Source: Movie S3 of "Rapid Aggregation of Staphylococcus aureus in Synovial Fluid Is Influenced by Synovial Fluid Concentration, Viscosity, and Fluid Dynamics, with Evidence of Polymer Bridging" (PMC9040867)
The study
The authors put S. aureus into host fluids that the bacteria could meet in a joint after surgery, such as bovine synovial fluid, serum or blood. They use confocal microscopy and image analysis to ask whether and how the cells group together, and how fluid composition, viscosity and movement affect this.

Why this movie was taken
It is one of three time-lapse recordings of the first hour after bacteria meet a fluid; the companion movies use buffer (PBS) alone and 10% bovine synovial fluid in PBS. Here the fluid is 10% human serum in PBS. The bacteria are a methicillin-resistant S. aureus LAC strain expressing GFP (AH1726 according to the methods), so the cells appear green. Single panel, confocal, ×60 magnification with an additional ×2 zoom. One image per minute for 1 h; no clock is printed. Scale bar 10 µm.

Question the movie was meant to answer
What happens to the distribution and grouping of the bacteria during the first hour in dilute human serum, if anything, and what shape do any groups take?

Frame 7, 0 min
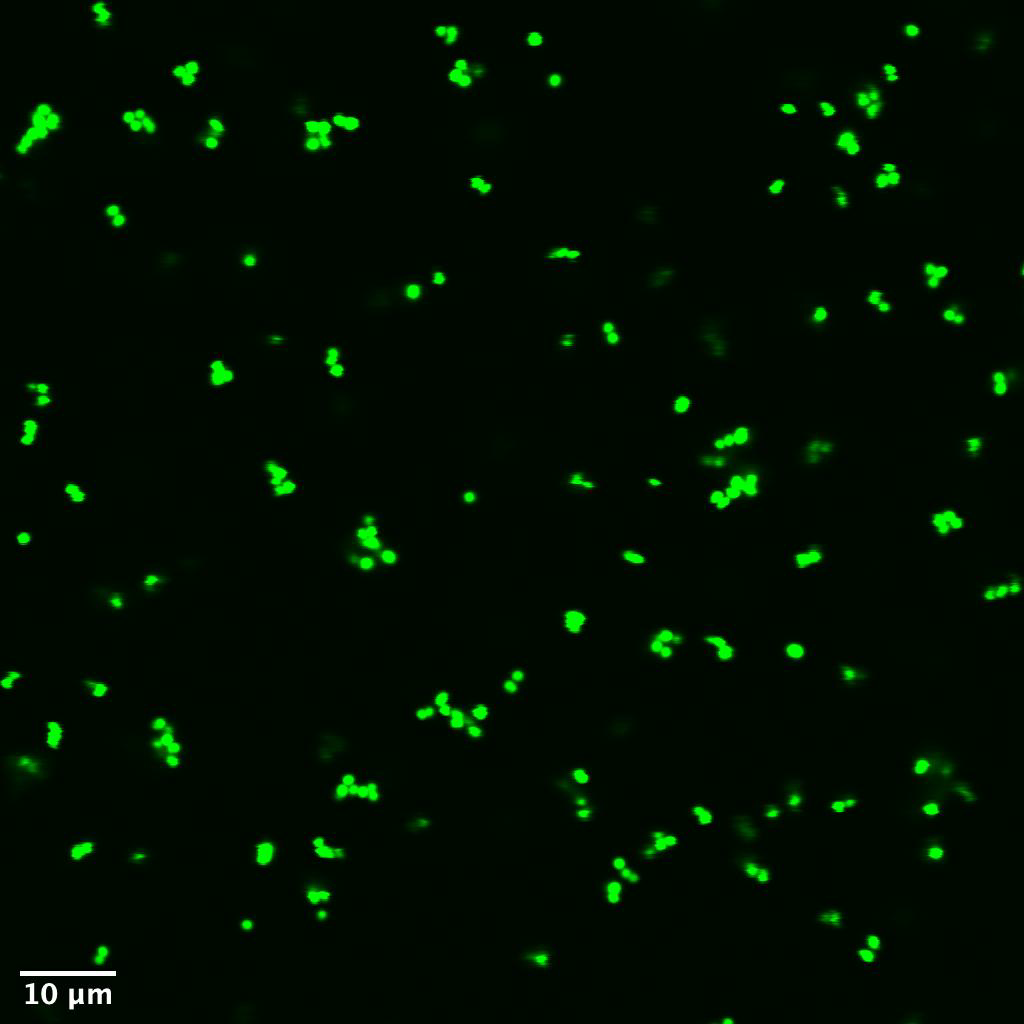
These are GFP-expressing *Staphylococcus aureus*, non-motile cocci about 1 µm across that travel only by Brownian motion, settling and flow. They divide in successive perpendicular planes and often separate incompletely, so small clumps are normal even without a host signal. Larger aggregates need cells to meet and then stick. In other work, surface adhesins such as ClfA and the fibronectin-binding proteins let fibrinogen and fibronectin bridge neighbouring cells. Serum has lost most of its fibrinogen to clotting but keeps fibronectin, albumin, antibodies and complement; protein A on the wall also binds IgG. Clinical isolates do clump in human serum, though less than in synovial fluid (PMC8557890). The experiment therefore asks whether dilute serum can still bridge cells, and whether any groups become compact clumps or open, branching chains.

At the start the population is dispersed: singles, pairs, tetrads and irregular groups of up to about a dozen cells lie across the field with wide gaps between them. The pairs and tetrads are probably division partners, while the looser groups could be older clumps or contacts made before imaging began. Most cells are still free: less than a quarter of their area stays in place from one image to the next. The number in focus has about doubled over the six preceding images, probably because cells are settling toward the glass. A group of about ten cells has meanwhile slid sideways through the right half of the field, so drift can also carry ready-made clumps.

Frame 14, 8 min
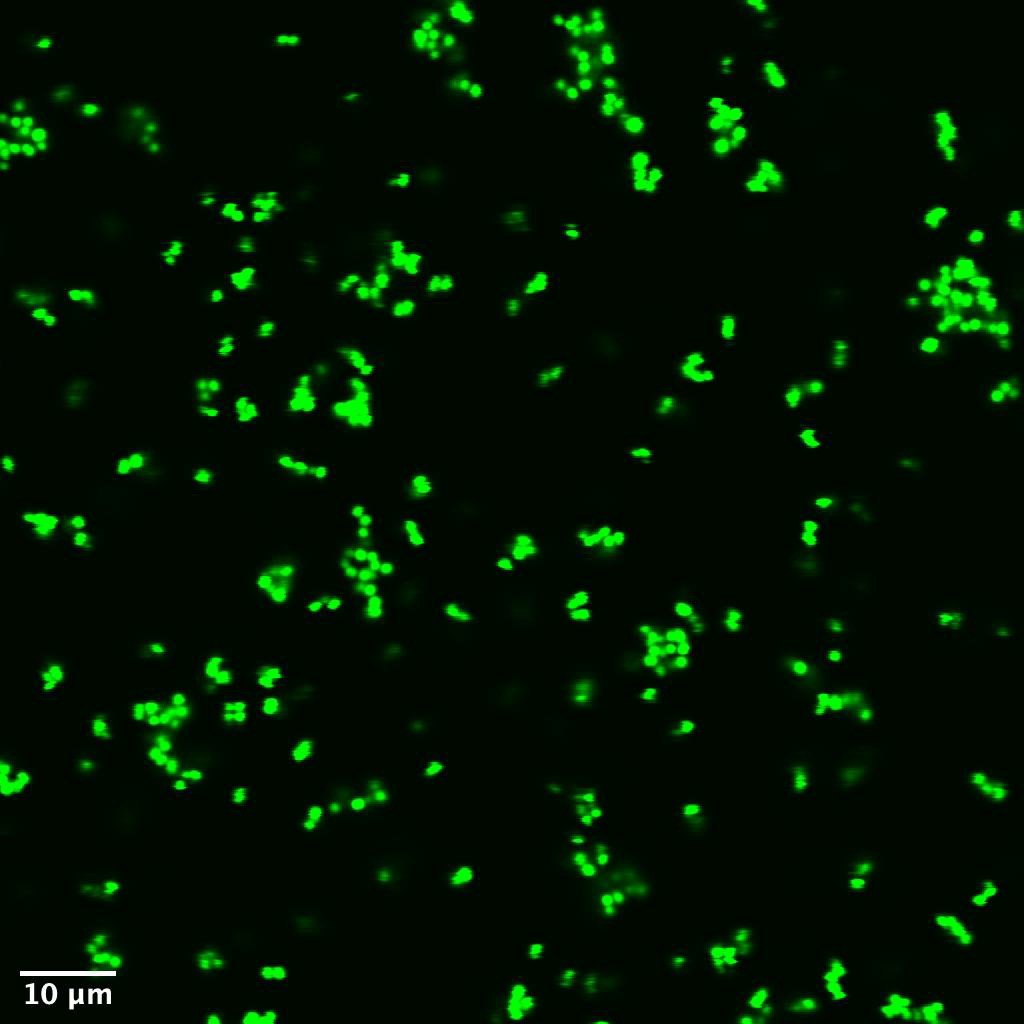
The bacteria are now aggregating, and too fast for division to explain: groups of roughly 10 to 30 or more cells have appeared within 8 minutes, less than one typical *S. aureus* generation even in rich medium. Some grow where they lie, while others arrive ready-made. A steady drift now carries free cells across the field in one direction at about 14 µm per minute; a clump of a dozen or more cells appears to ride it, passing just above the group left of centre at 3 minutes and leaving by 7. More cells also occupy the focal plane, so drift and settling probably both raise the encounter rate. About two thirds of the cell area is newly occupied from one image to the next, so most cells are not yet held.

The group left of centre stayed in place and grew from about seven cells into an open ring with chain-like arms by 5 minutes. A further clump lay at its lower arm at 7 minutes but was gone by 8, so some contacts are transient or only apparent. The held groups are loose and branched, with gaps, which suggests that cells mostly stay where they first touch rather than packing into compact balls. Serum proteins such as fibronectin or IgG could be the bridges, but nothing here identifies them. Many small groups remain unattached.

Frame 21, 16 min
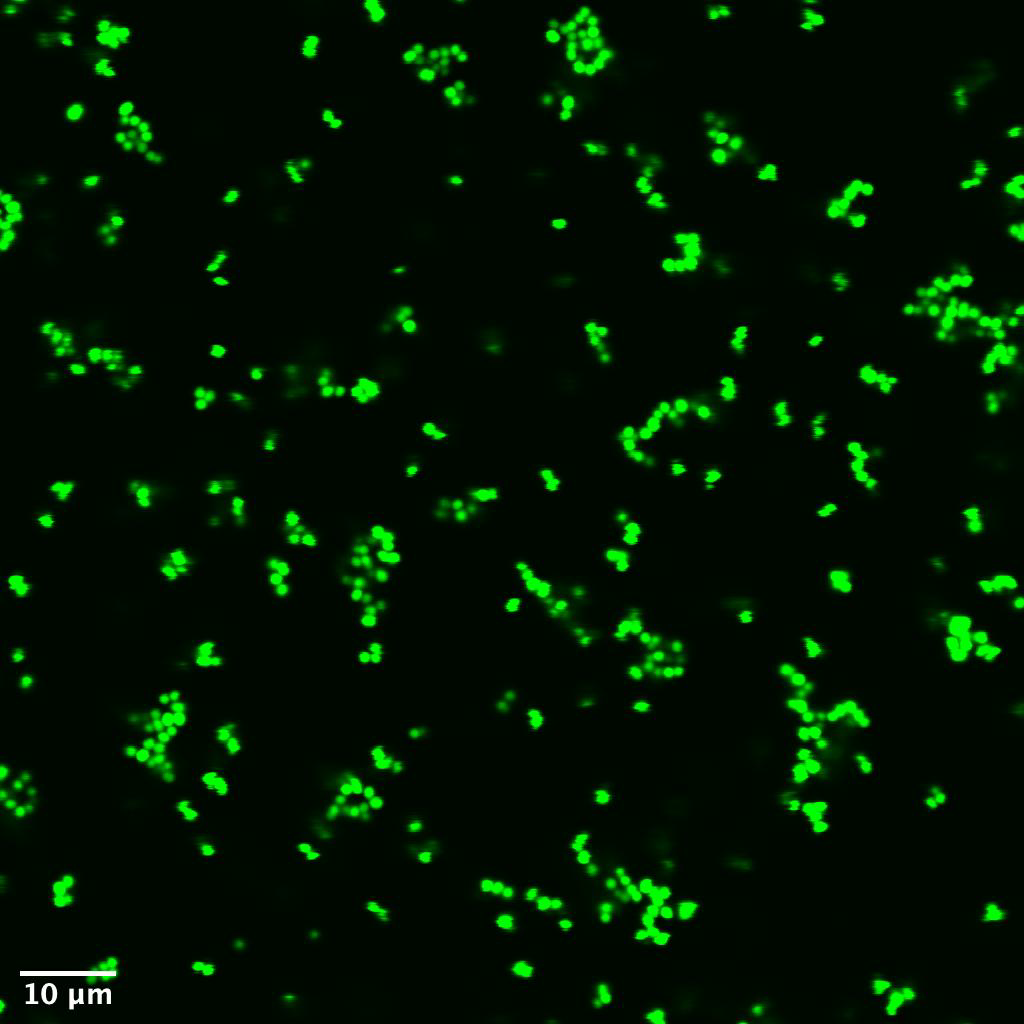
The bacteria continue to aggregate, now mostly as held groups that catch pieces from a passing stream. Free pairs, tetrads and clumps still drift in the same direction at about 10 µm per minute, and half of the cell area is newly occupied in each image, while only about a tenth has been held for ten images or more. The ring left of centre stayed put and gained an arc of cells on one side during the last two minutes. The large group near the right edge spread into branching arms, which changed from minute to minute as pieces arrived and left. New open groups also formed, including a curved chain of about a dozen cells right of centre.

At lower right a short row present since 8 minutes became a V-shaped chain by 14 minutes. It now carries a lower half of about ten more cells, but only in this last frame, so they may be a passing clump.

The stationary groups have probably settled on or stuck to the glass. Many drifting pieces pass them by, so not every encounter produces a lasting bond.

The top group shortened from a strand into a rounded cluster by bending or losing its tail, and the lower-left arc filled in. I earlier suggested that cells stay where they first touch; the contacts now look at least partly flexible, although most groups remain open.

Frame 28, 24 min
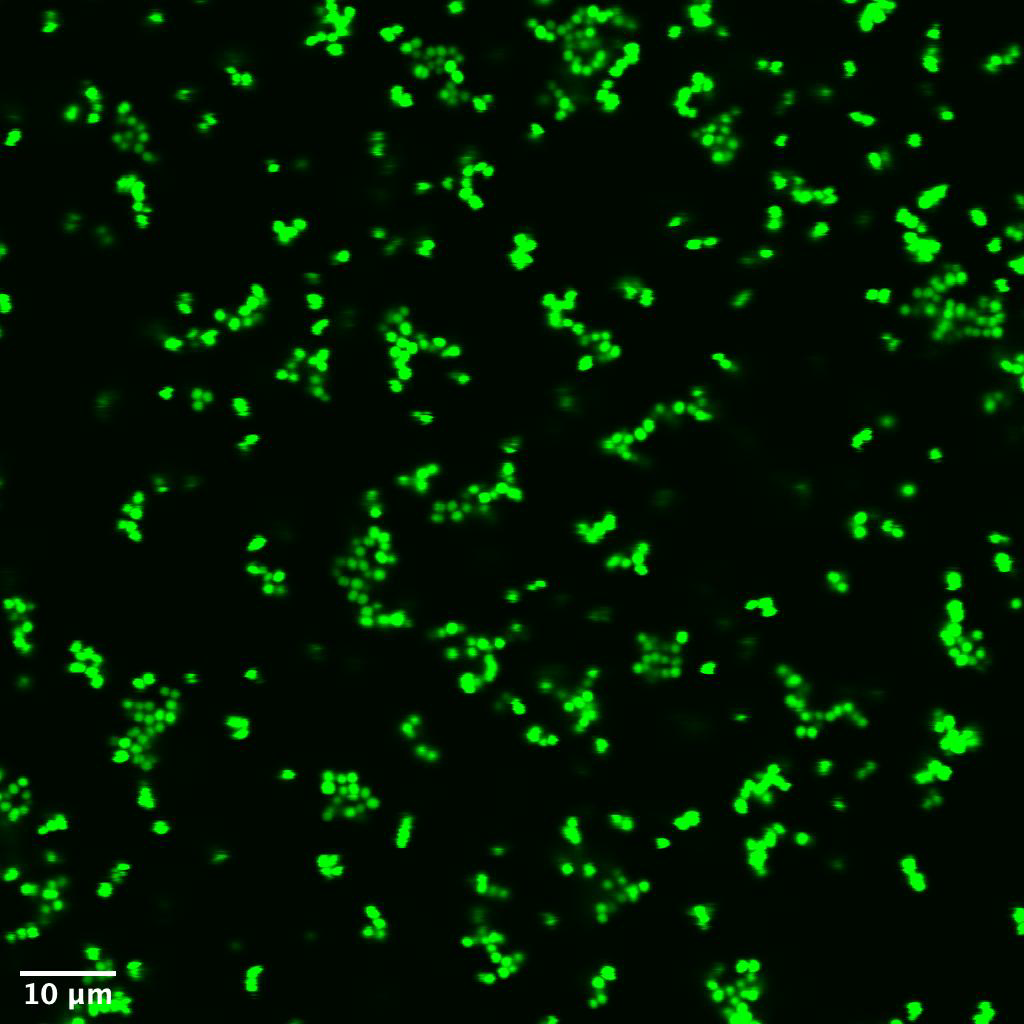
The bacteria are still aggregating, and lasting groups now stand apart from passing contacts. The ring left of centre, the curved chain right of centre and the large right-hand group have all held their places for eight minutes, so their cells are probably stuck to the glass as well as to each other. They gain and lose mainly edge pieces. The top group gained bright arms around an older core, a small upper-right group filled into a patch of about 15 cells, and a short row near the centre, just beyond the ring, lengthened into a second chain.

Anchored cells are mostly dimmer than newcomers, probably from repeated bleaching or a small focus offset rather than lost GFP expression; cells held for 20 images average about a quarter less signal than new arrivals.

The string at lower right shed its lower half within a minute, leaving the forked upper part, so that half was a passing clump. More clumps of 5 to 15 cells now ride the drift, still about 10 µm per minute in the same direction, suggesting that grouping also occurs in the fluid. Shapes remain mixed: flat, gapped patches and chains, with few dense balls.

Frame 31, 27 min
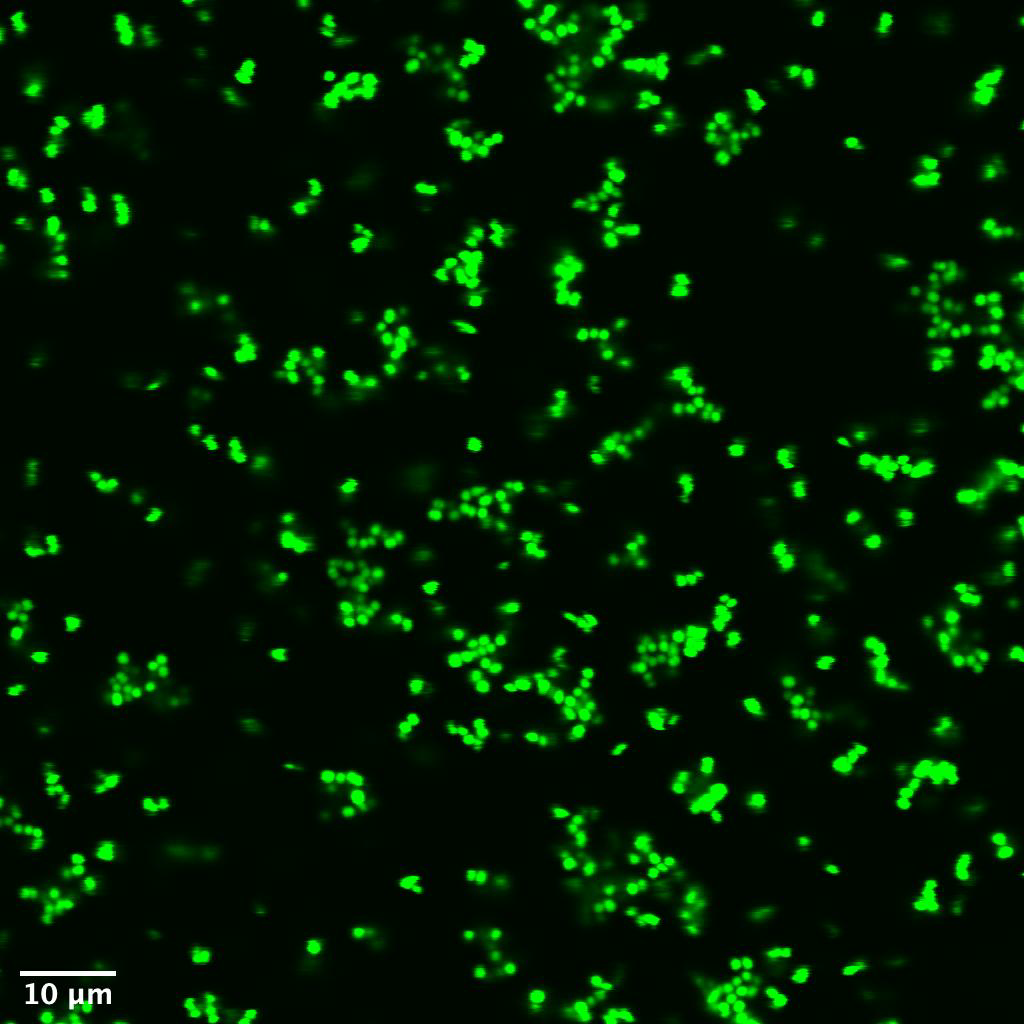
The bacteria keep aggregating, but groups now gain and lose cells at similar visible rates, so total growth in these three minutes is modest. The clearest gain is at lower centre, where a loose scatter of about ten cells took in neighbouring clumps and became an open network of roughly 25 to 30. The dim patch of about 15 cells at right of centre held its shape for three minutes, then a bright clump settled against one side.

Losses were also large. A patch at lower left of centre lost about half its cells between 25 and 26 minutes, and the forked remnant thickened into a cluster, then shrank to a short chain. The larger patch at lower left, held since about 8 minutes, thinned and sits 3 to 4 µm from its former place by 27 minutes. This corrects my claim that lasting groups exchange mainly edge pieces. The bonds are probably weak or few enough for the passing flow to break, though some cells may have tilted out of focus.

The top and right-hand groups opened further. The curved chain right of centre gained side cells at 25 minutes, then lost them and bent into a zigzag with a gap near its middle. Flexible contacts therefore rearrange without general compaction.

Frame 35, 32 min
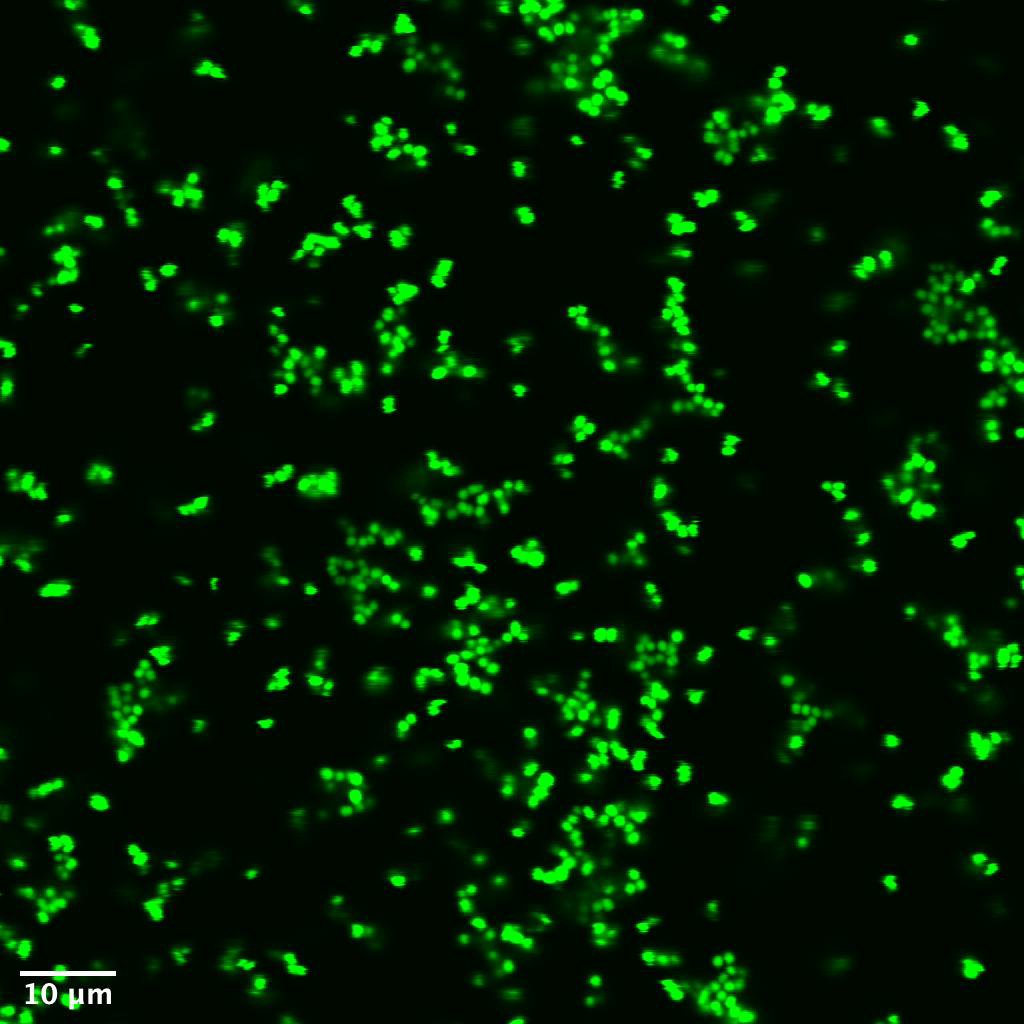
The bacteria keep aggregating by capturing ready-made clumps, but only some captures last. A clump of about ten cells appeared above the right-hand edge arc at 28 minutes and has held its place since, opening into a rounded patch, probably after landing on the glass. By contrast, the bright clump I described settling against the patch at right of centre was gone a minute later. The patch's dim core stayed almost unchanged while a larger arc attached around 31 minutes and then partly left. Cores therefore seem held at several contacts, probably to both glass and neighbours, and newcomers by few.

A brief jolt at 29 minutes distorted part of that scan, yet the anchored groups there kept their places.

The large right-hand group filled in, so its earlier opening was reversible. Around the lower centre, neighbouring groups and the reshaped network now nearly meet. Ten or so cells extend the zigzag, formerly the curved chain, into a long chain, but only in this last frame, so attachment is unproven.

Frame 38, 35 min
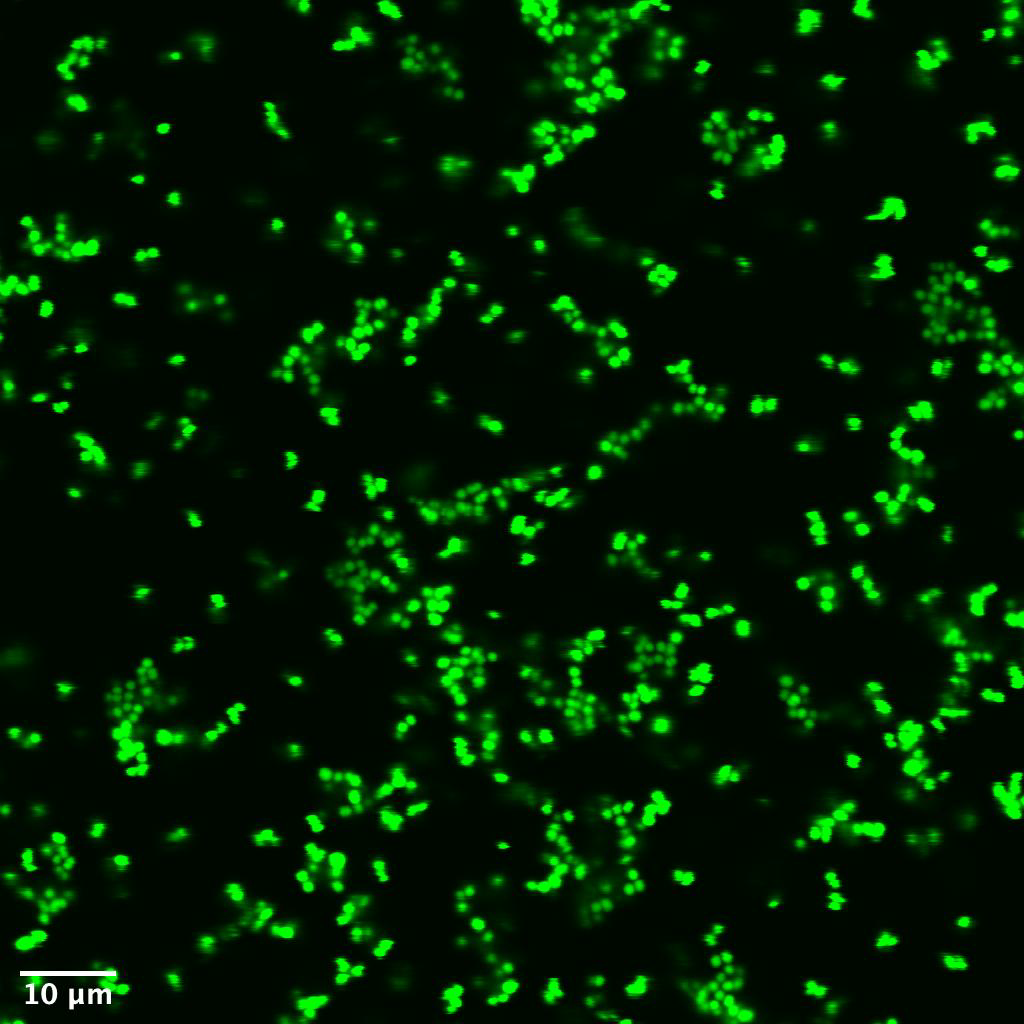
The bacteria are still grouping by trial and error: anchored cores persist while the clumps touching them are swapped. The upper-right patch shed its bright edge cells by 33 minutes, stood as a bare dim core, then gained a new bright arc at 35. The ten cells extending the zigzag were gone a minute later, so they were a passing contact.

The most lasting gain links neighbours. Bright cells arrived between the lower-centre groups at 33 minutes, and about eight remain as a small clump between the original ring left of centre, now an open patch, and the denser cluster below it. In the last minute, cells also lengthened the central chain beside that patch toward the zigzag, leaving a broken line about 30 µm long, though contact is unproven.

Protruding tips probably meet drifting clumps before inner gaps do, which would favour branching growth. A rounded cluster below the large right-hand group also opened into a bent string, so compaction is still not prevailing.

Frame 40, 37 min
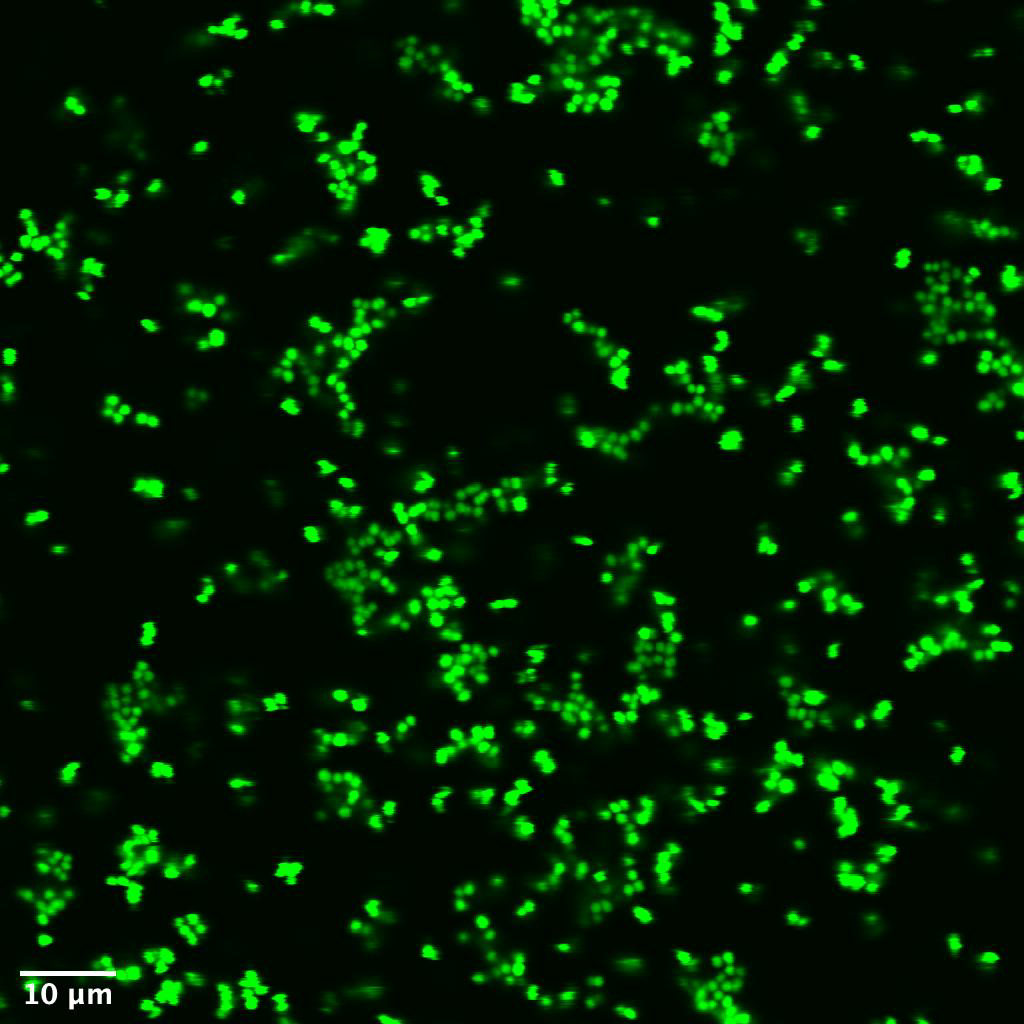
The bacteria are still exchanging clumps with anchored cores, and the drift seen since the first minutes keeps delivering them. Similar-looking clumps of about 10 to 15 cells, one from below the top group and one at lower left, appear about 10 µm farther in that same direction each minute. If they are the same clumps, groups travel intact. Drift raises encounters but probably also pulls on weak bonds.

Most captures again failed. The upper-right patch lost its new arc within a minute and is a bare core again. The broken line toward the zigzag reopened, so that link was only passing. The group above the open patch filled with bright cells at 36 minutes, then kept only part of them as a descending chain.

Some links held: the small clump between the lower-centre groups persists, and the central chain's near end now almost meets the open patch. Anchored groups remain flat and branched.

